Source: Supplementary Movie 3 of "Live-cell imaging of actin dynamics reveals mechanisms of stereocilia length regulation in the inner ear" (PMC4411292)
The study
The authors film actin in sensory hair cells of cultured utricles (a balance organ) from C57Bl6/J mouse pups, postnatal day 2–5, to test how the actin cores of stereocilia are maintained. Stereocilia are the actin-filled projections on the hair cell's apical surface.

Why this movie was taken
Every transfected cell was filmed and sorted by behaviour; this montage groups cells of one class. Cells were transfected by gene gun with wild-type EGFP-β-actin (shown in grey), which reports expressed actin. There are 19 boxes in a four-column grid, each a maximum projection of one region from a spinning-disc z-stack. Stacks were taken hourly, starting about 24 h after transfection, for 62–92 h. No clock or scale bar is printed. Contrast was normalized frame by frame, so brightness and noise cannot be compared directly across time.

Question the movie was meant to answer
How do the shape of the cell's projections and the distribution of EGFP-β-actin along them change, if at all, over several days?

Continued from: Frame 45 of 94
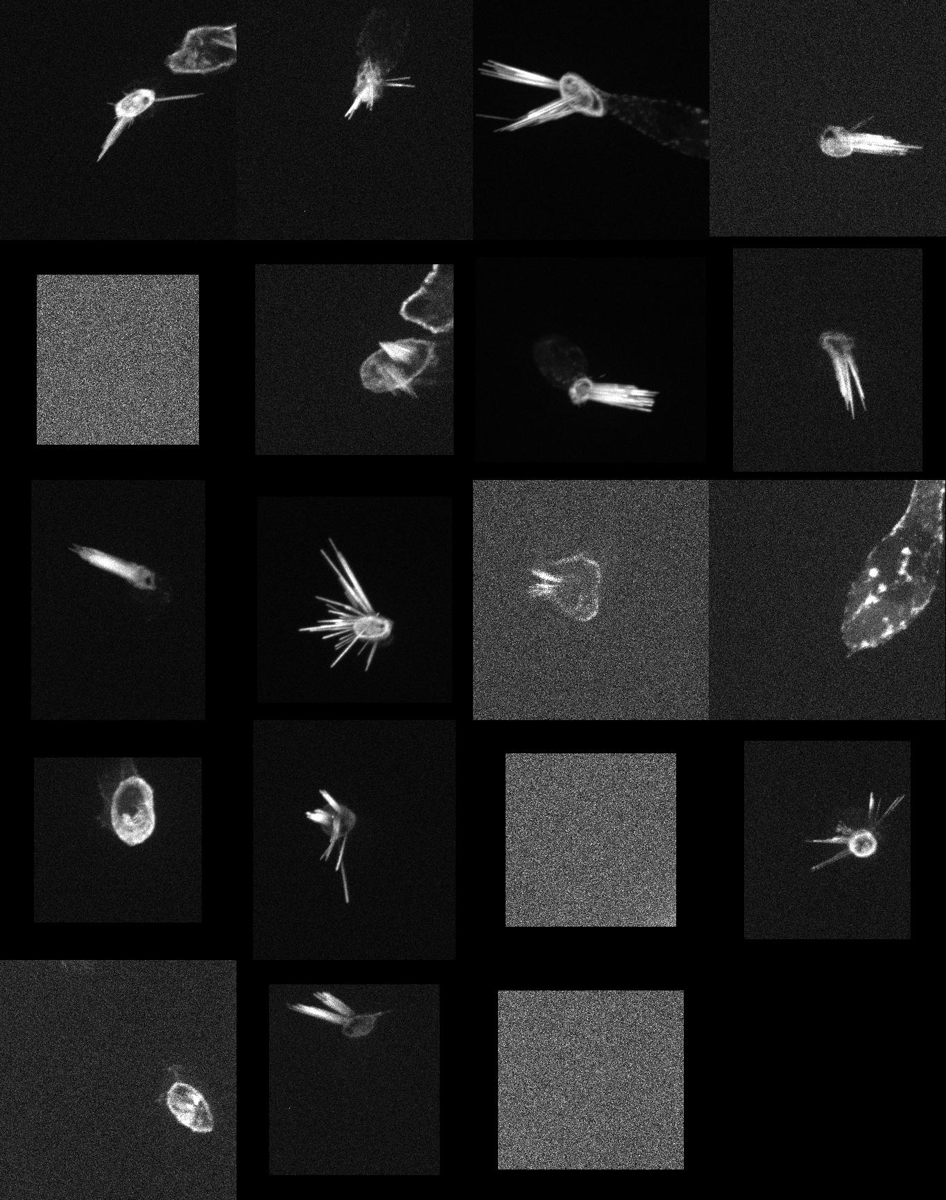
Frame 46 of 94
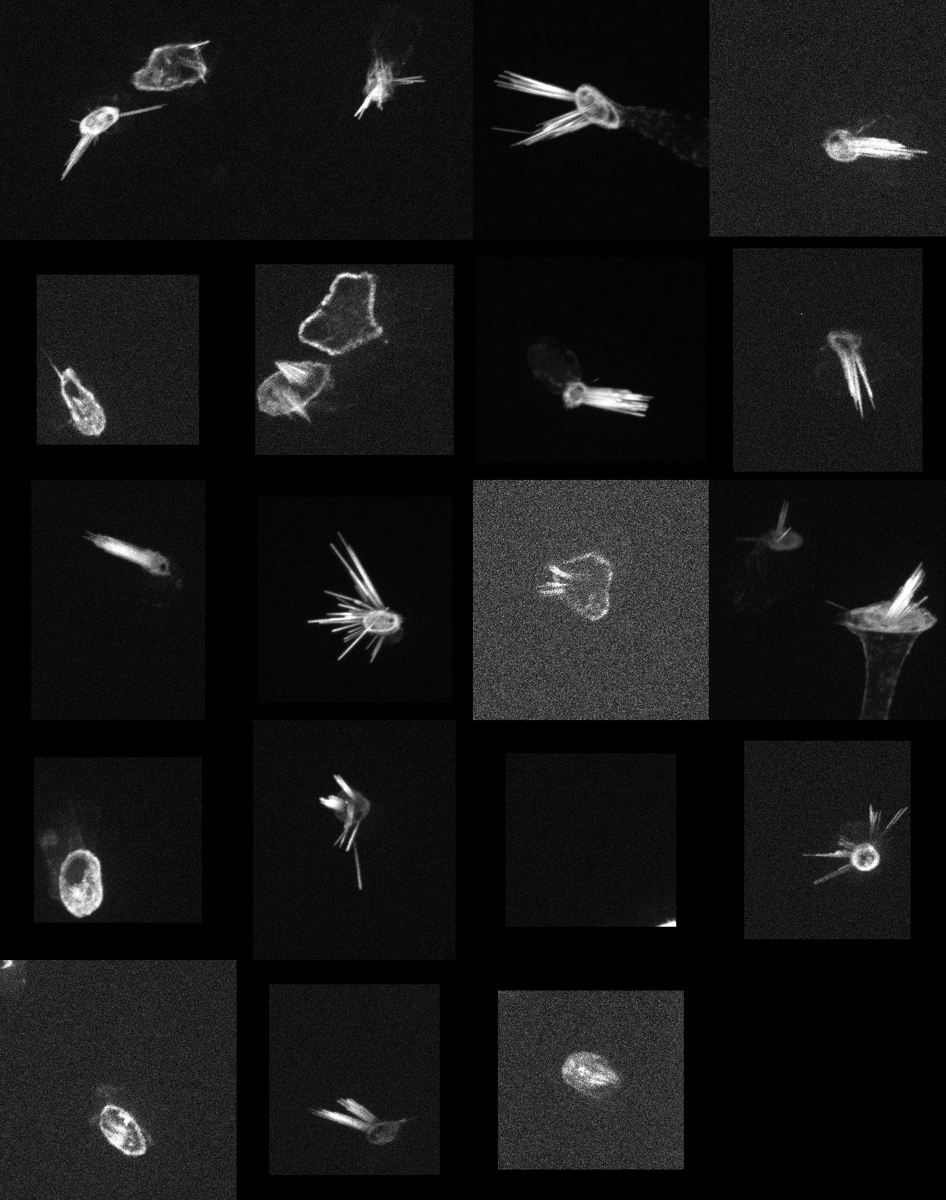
A large tissue displacement brings several cells back into view within the hour, and their actin structures return assembled, which argues that their earlier disappearance was movement rather than breakdown. The flask-shaped cell returns with an upright stereocilia bundle standing on a dense apical plate above a narrow neck, so the internal puncta of its body, now out of view, coexisted with an intact bundle. Stress is therefore less likely to have been severe, whatever the puncta are.

The narrow apex also reappears with its long end process, which has persisted unusually long for a filopodium. Its apex has changed while mostly hidden: actin now fills the wide half, leaving a dark oval near the end that bears the process. This resembles a cuticular plate assembling around an actin-poor zone, though no clear bundle stands on it.

A streaked oval apex returns in a blank region and matches the one that had faded there, so it had sunk out of focus.

The lobed cell's wedge now points past its rim as a short bundle. The splayed, fan-shaped and spiky bundles keep their shafts, and the rounded apex keeps its actin meshwork at one end.

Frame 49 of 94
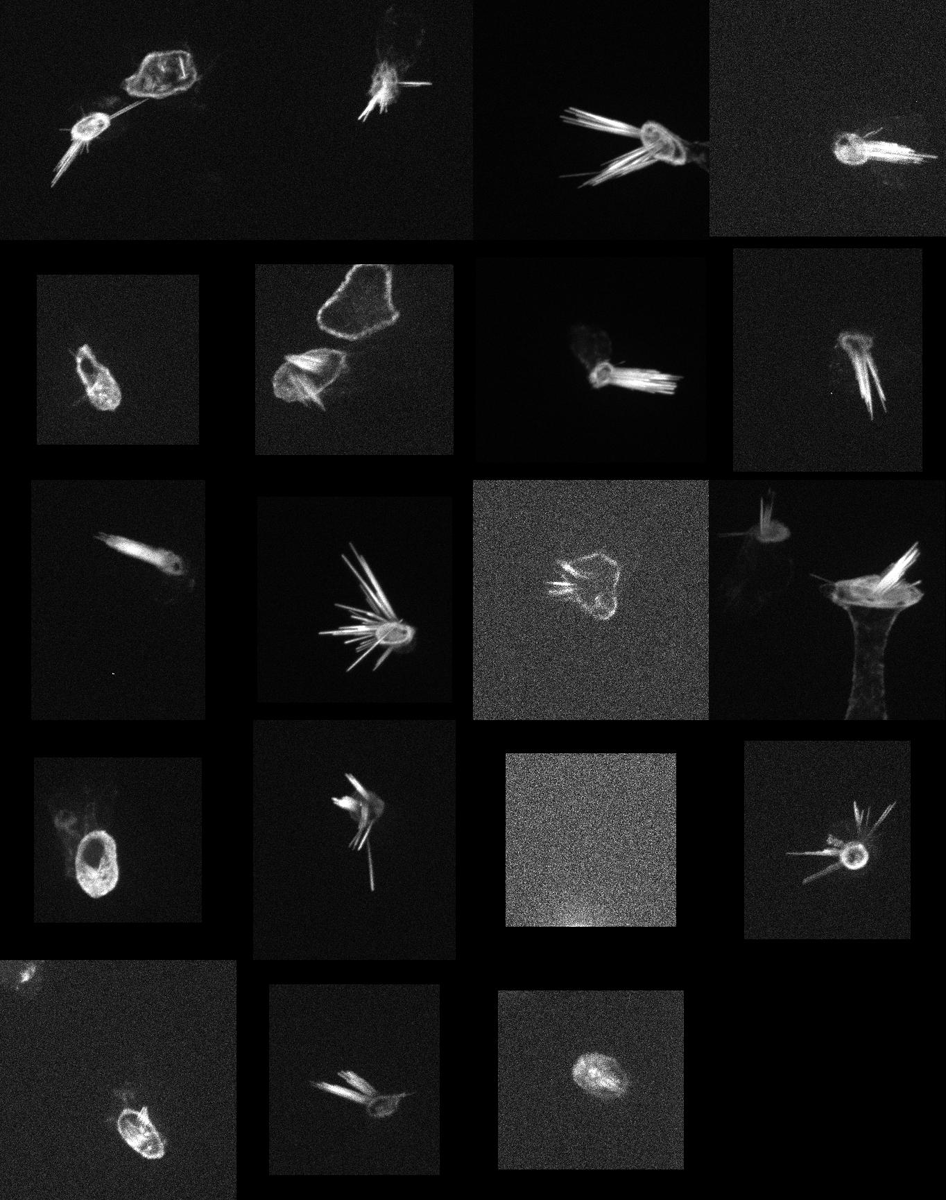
The hair cells conserve their stereocilia cores for three more hours, while actin in less ordered structures keeps turning over. The splayed cell drifts with both shaft groups intact, and the flask-shaped cell keeps its upright bundle angled the same way on its dense apical plate. This is consistent with rootlets holding crosslinked shafts in the cuticular plate.

The narrow apex behaves differently: its long end process shortens over successive hours and is almost gone at the end, though the apex remains in view. Net disassembly and retraction fit a labile, filopodium-like extension, although tilting could foreshorten it.

Cortical actin also rearranges. In the rounded apex, dense meshwork now covers about two thirds of the interior and leaves one clean oval clearing. This arrangement is more like an assembling cuticular plate around an actin-poor zone than a passing contraction, because it has become steadily more uniform. The irregular apex beside the small ringed bundle loses its corner spike and gains bright bars inside, probably through rebundling or a spike folding over its surface. The faint cell's edge tuft holds its extent but is resolved as separate shafts, without clear growth.

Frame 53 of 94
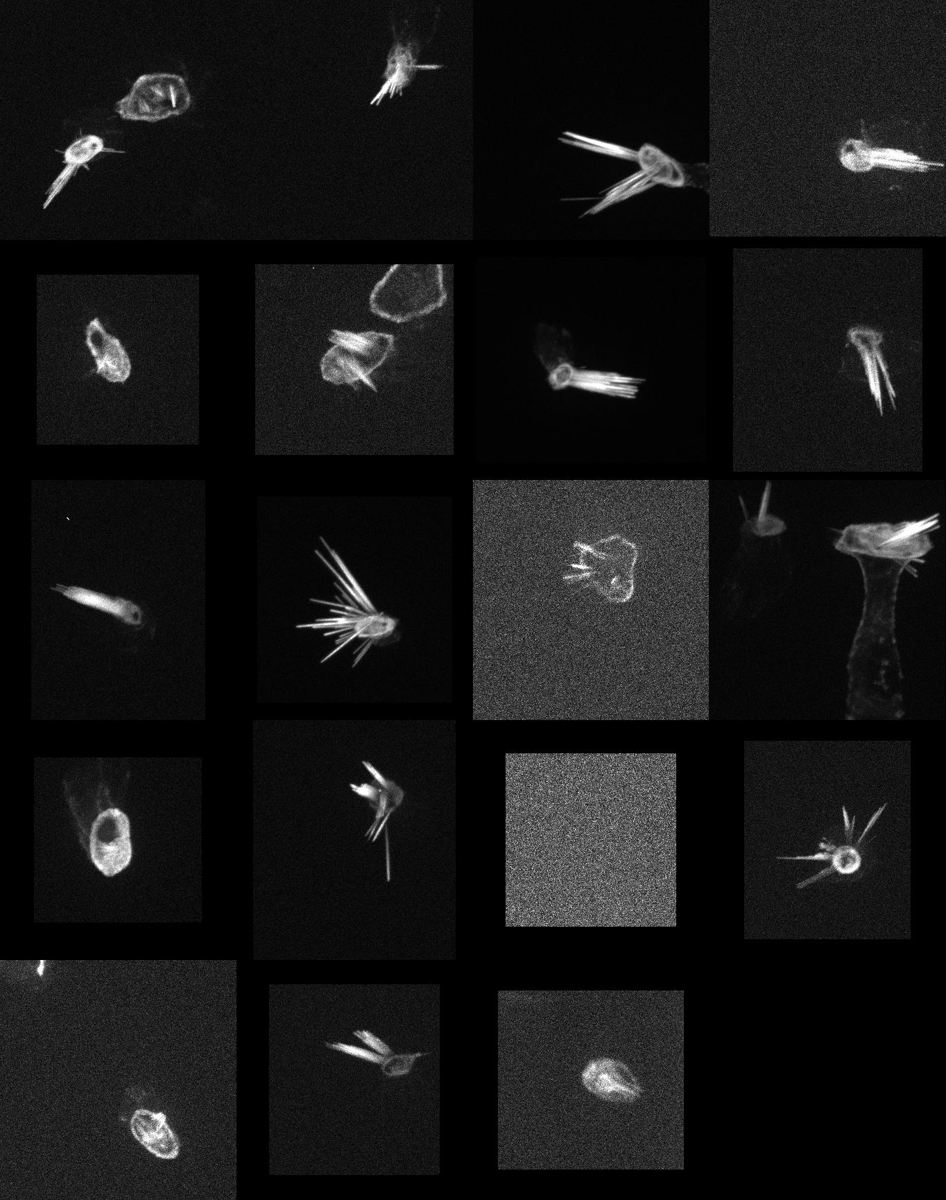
The lobed cell's nascent bundle extends across and beyond its rim as parallel bars. It is now about twice as long as the compact tuft from which it began, with little change in width, so coordinated shaft growth is likely, although leaning could contribute. The older bundles hold their length over the same four hours, even as some change orientation. The flask-shaped cell's bundle leans progressively toward its apical plate, while its smaller neighbour's side projection swings from nearly horizontal to steeply upright and its main shafts overlap into one. Both cells changing together suggests tissue tilt or rotation. The flask-shaped cell's internal puncta are again visible below the intact bundle, now directly showing that the two coexist.

Other protrusions are less stable. The slender process reaching from the small ringed apex to its irregular neighbour loses contact and then shortens hour by hour to less than half; it probably retracted, though tilt could foreshorten it. Another oval apex loses its upright spike more gradually, leaving a compact rim spot, through retraction or folding.

In the streaked oval apex, diffuse actin resolves into strands converging at one end, probably by cortical bundling or contraction, although focus may contribute.

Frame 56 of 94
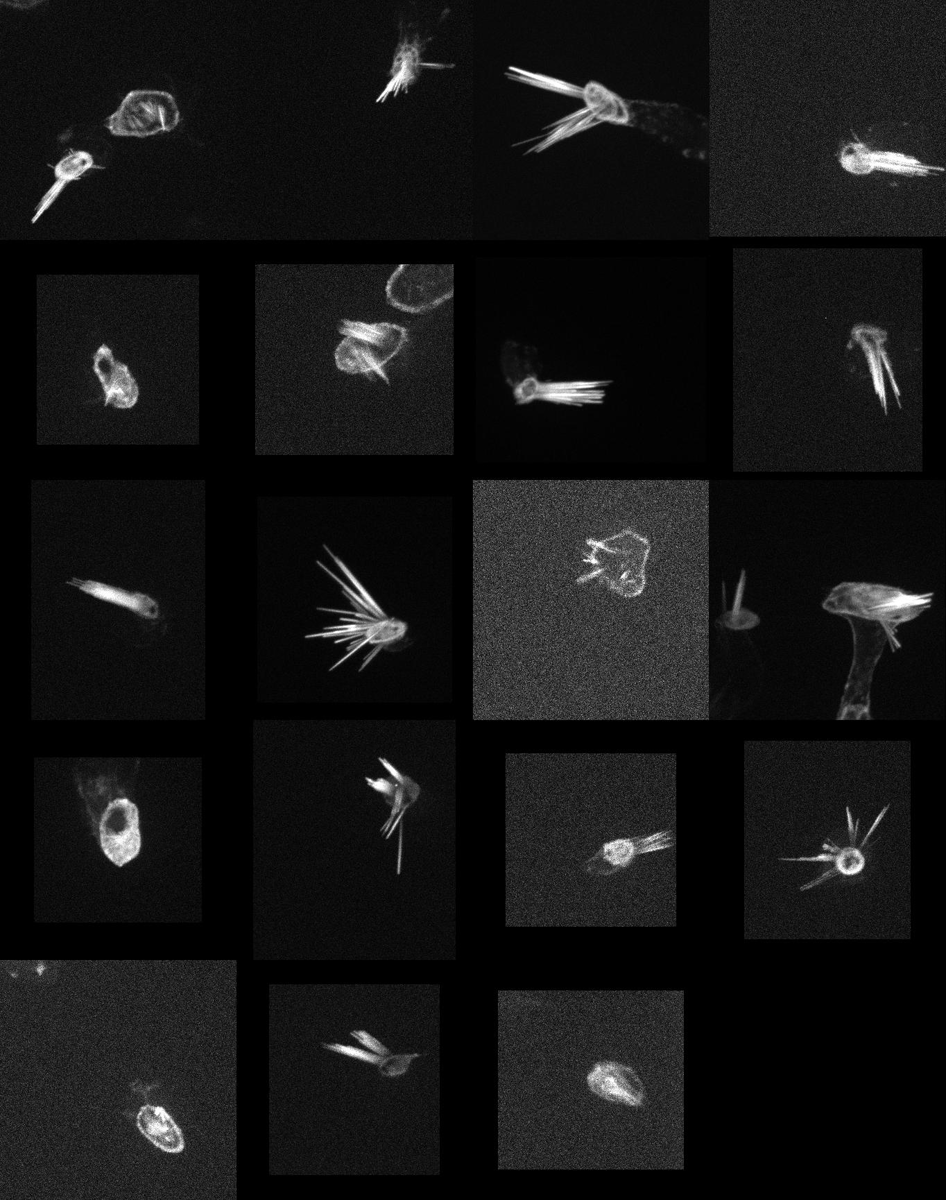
The older stereocilia bundles hold their length for three more hours, and a labelled bundle and its apical surface reappear in a blank region within the last hour. Assembling all of that in an hour is implausible, and other cells shift in the same hour, so a cell probably moved back into the imaged volume with its cores intact. Its apex is now brighter than its shafts, the reverse of the ringed bundle that left this region, so either its angle or its actin distribution has changed.

The splayed cell makes its own jump an hour earlier, with both shaft groups unchanged and the sparse puncta of its body exposed again. The flask-shaped cell's bundle continues leaning until it lies almost along its plate, while projections on the plate's opposite side appear longer. This fits the tissue rotation suggested earlier better than new growth. The lobed cell's new bundle gains about another tenth in length.

Cortical actin remains labile. The narrow oval apex pinches at its waist, perhaps as actomyosin tension rises around the rim. The rounded apex draws its actin-rich end into a point. In the streaked oval apex, the converging strands loosen, so that convergence was temporary, though refocusing could contribute.

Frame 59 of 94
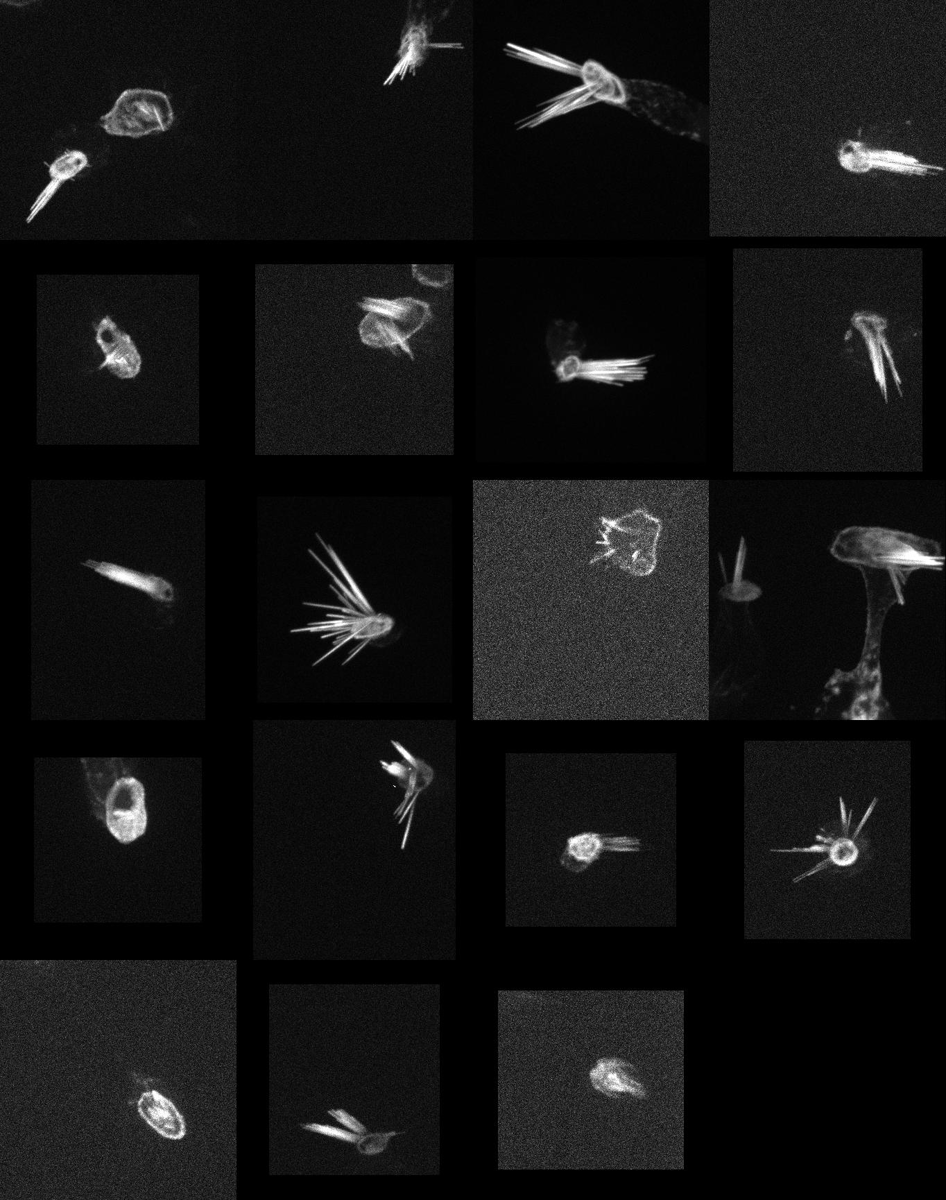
One bundle shows a first sign of damage while most other stereocilia cores keep their form. In the fan-shaped bundle with a faint body beside its ring, a distal end bends sharply away from the group in the first hour, then straightens into a slanted tip. Stiff crosslinked cores rarely bend like this, so one core or its lateral links may have failed, although contact with something outside could also push it.

The flask-shaped cell's neck becomes longer and thinner hour by hour as its punctate body comes into view, yet its bundle and dense apical plate stay intact. The neck's sparse cortical actin probably lets it stretch or reshape as tissue moves, while crosslinked shafts resist, although rotation could produce part of the narrowing. The bundle with two parallel shaft groups jumps far within one hour without changing length.

One long single projection on a multi-shaft apex swings toward its neighbours and reaches less far beyond them. The swing favours tilt and foreshortening, though retraction could contribute.

The rounded apex smooths its pointed end and the narrow oval's waist opens, so both deformations were temporary. The streaked oval apex loses its smooth rim and turns ragged over successive hours. Because a similar earlier loss was followed by this apex's return, sinking out of focus is more likely than breakdown.

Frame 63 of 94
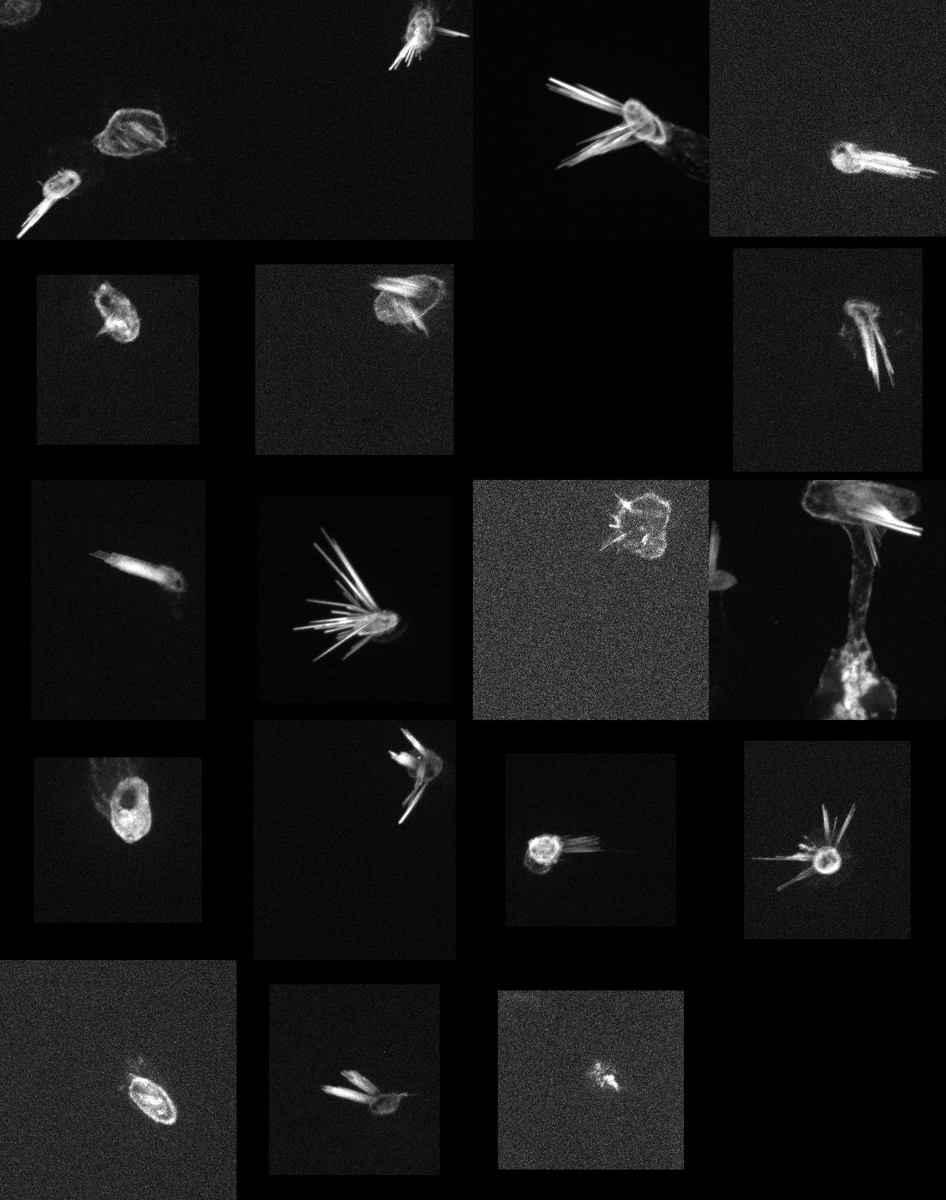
The fan-shaped bundle whose tip bent earlier now loosens, while most other stereocilia cores stay intact. Its shafts first swing together and a distal end kinks away from the group again. An hour later the shafts diverge, and curved strands stand out near the base. Stiff crosslinked cores usually pivot rather than curve, so lateral links may have failed or some cores bent, though thinner protrusions or mechanical contact could look similar. Its region then goes black without even background noise, at about the minimum recording length, so its recording probably ended; this is not evidence of cell death.

The flask-shaped cell shifts upward, exposing a long neck that widens into a body rich in reticulate actin. The neck is not clearly thinning further, and the bundle persists.

The streaked oval apex condenses into a patch with a tail, then into puncta. This stepwise loss resembles the earlier episode, so defocus remains plausible, but actin breakdown is not excluded.

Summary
These neonatal utricle cells are mostly still building stereocilia, whose parallel, crosslinked actin cores stand on a cuticular plate. EGFP-β-actin ran along the shafts of several bundles from the start, and many lengthened. The spiky cell's longest shafts grew steadily: their reach from the apex centre rose by about two thirds between 2 and 33 h, then levelled off until a small late gain. The compact second-row bundle gained roughly as much over 62 h. The splayed cell gained about 13% in 16 h and then held. The lobed cell began without an ordered bundle, formed a tuft from about 19 h, and doubled its length by 55 h. In the rounded and narrow apices, actin gradually filled the surface around a single dark oval, probably as cuticular plates assembled.

Thin processes extended and retracted within hours. Many disappearances were drift or defocus, since cells returned intact; one joined pair of outlines never did. Most recordings end at 61–62 h; three cells continue to 71–72 h or longer. The spiky cell, alone after 72 h, shows puncta in its body, then bent and missing shafts, and a process that collapses into a bright bead (74–93 h), which suggests late damage.

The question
Projections change shape slowly, mainly by growing. Gains occurred in the spiky cell (frames 3, 17, 34), the compact second-row bundle (1, 24, 63), the small ringed cell (17, 34, 63) and the lobed cell (24, 41, 56). Label runs along most shafts, with no tip-to-base front. The small ringed cell is an exception: one shaft group was about three times brighter distally at 30 h and more even by 52 h. This fits cores assembling while the reporter is available. Other work finds formed cores stable, with actin added mainly at tips [PMC12215623]. Projection, tilt, missing scale and contrast rescaling prevent absolute growth rates, and turnover inside filled cores is not excluded.

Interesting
1. The lobed cell probably makes a hair bundle anew. Over half of mouse utricular hair cells are added after birth, mostly in the first week [PMC6602158], so this is plausible. Confidence is high for the growing tuft, moderate for identity. Filming with an Atoh1 reporter, then staining for espin and myosin VIIa, would test this. The faint cell beside the vanished pair also gains edge shafts, less certainly.

2. The dark oval left as actin fills the rounded and narrow apices may be a fonticulus or a wider actin-free zone, as on the kinocilium side of developing outer hair cells [PMC13072209]. Confidence is moderate. Staining the basal body and a cuticular plate protein such as LMO7 in the same cells would decide.

3. The flask-shaped cell has a long neck and reticulate actin in its body at 62 h, while its bundle persists. The shape suggests a type I hair cell, which is amphora-shaped with an apical neck [PMC6602158]; the actin could reflect overexpression or stress. Confidence is moderate for shape and low for cause. Type-specific markers, viability dyes and lower expression with phalloidin comparison would test this.

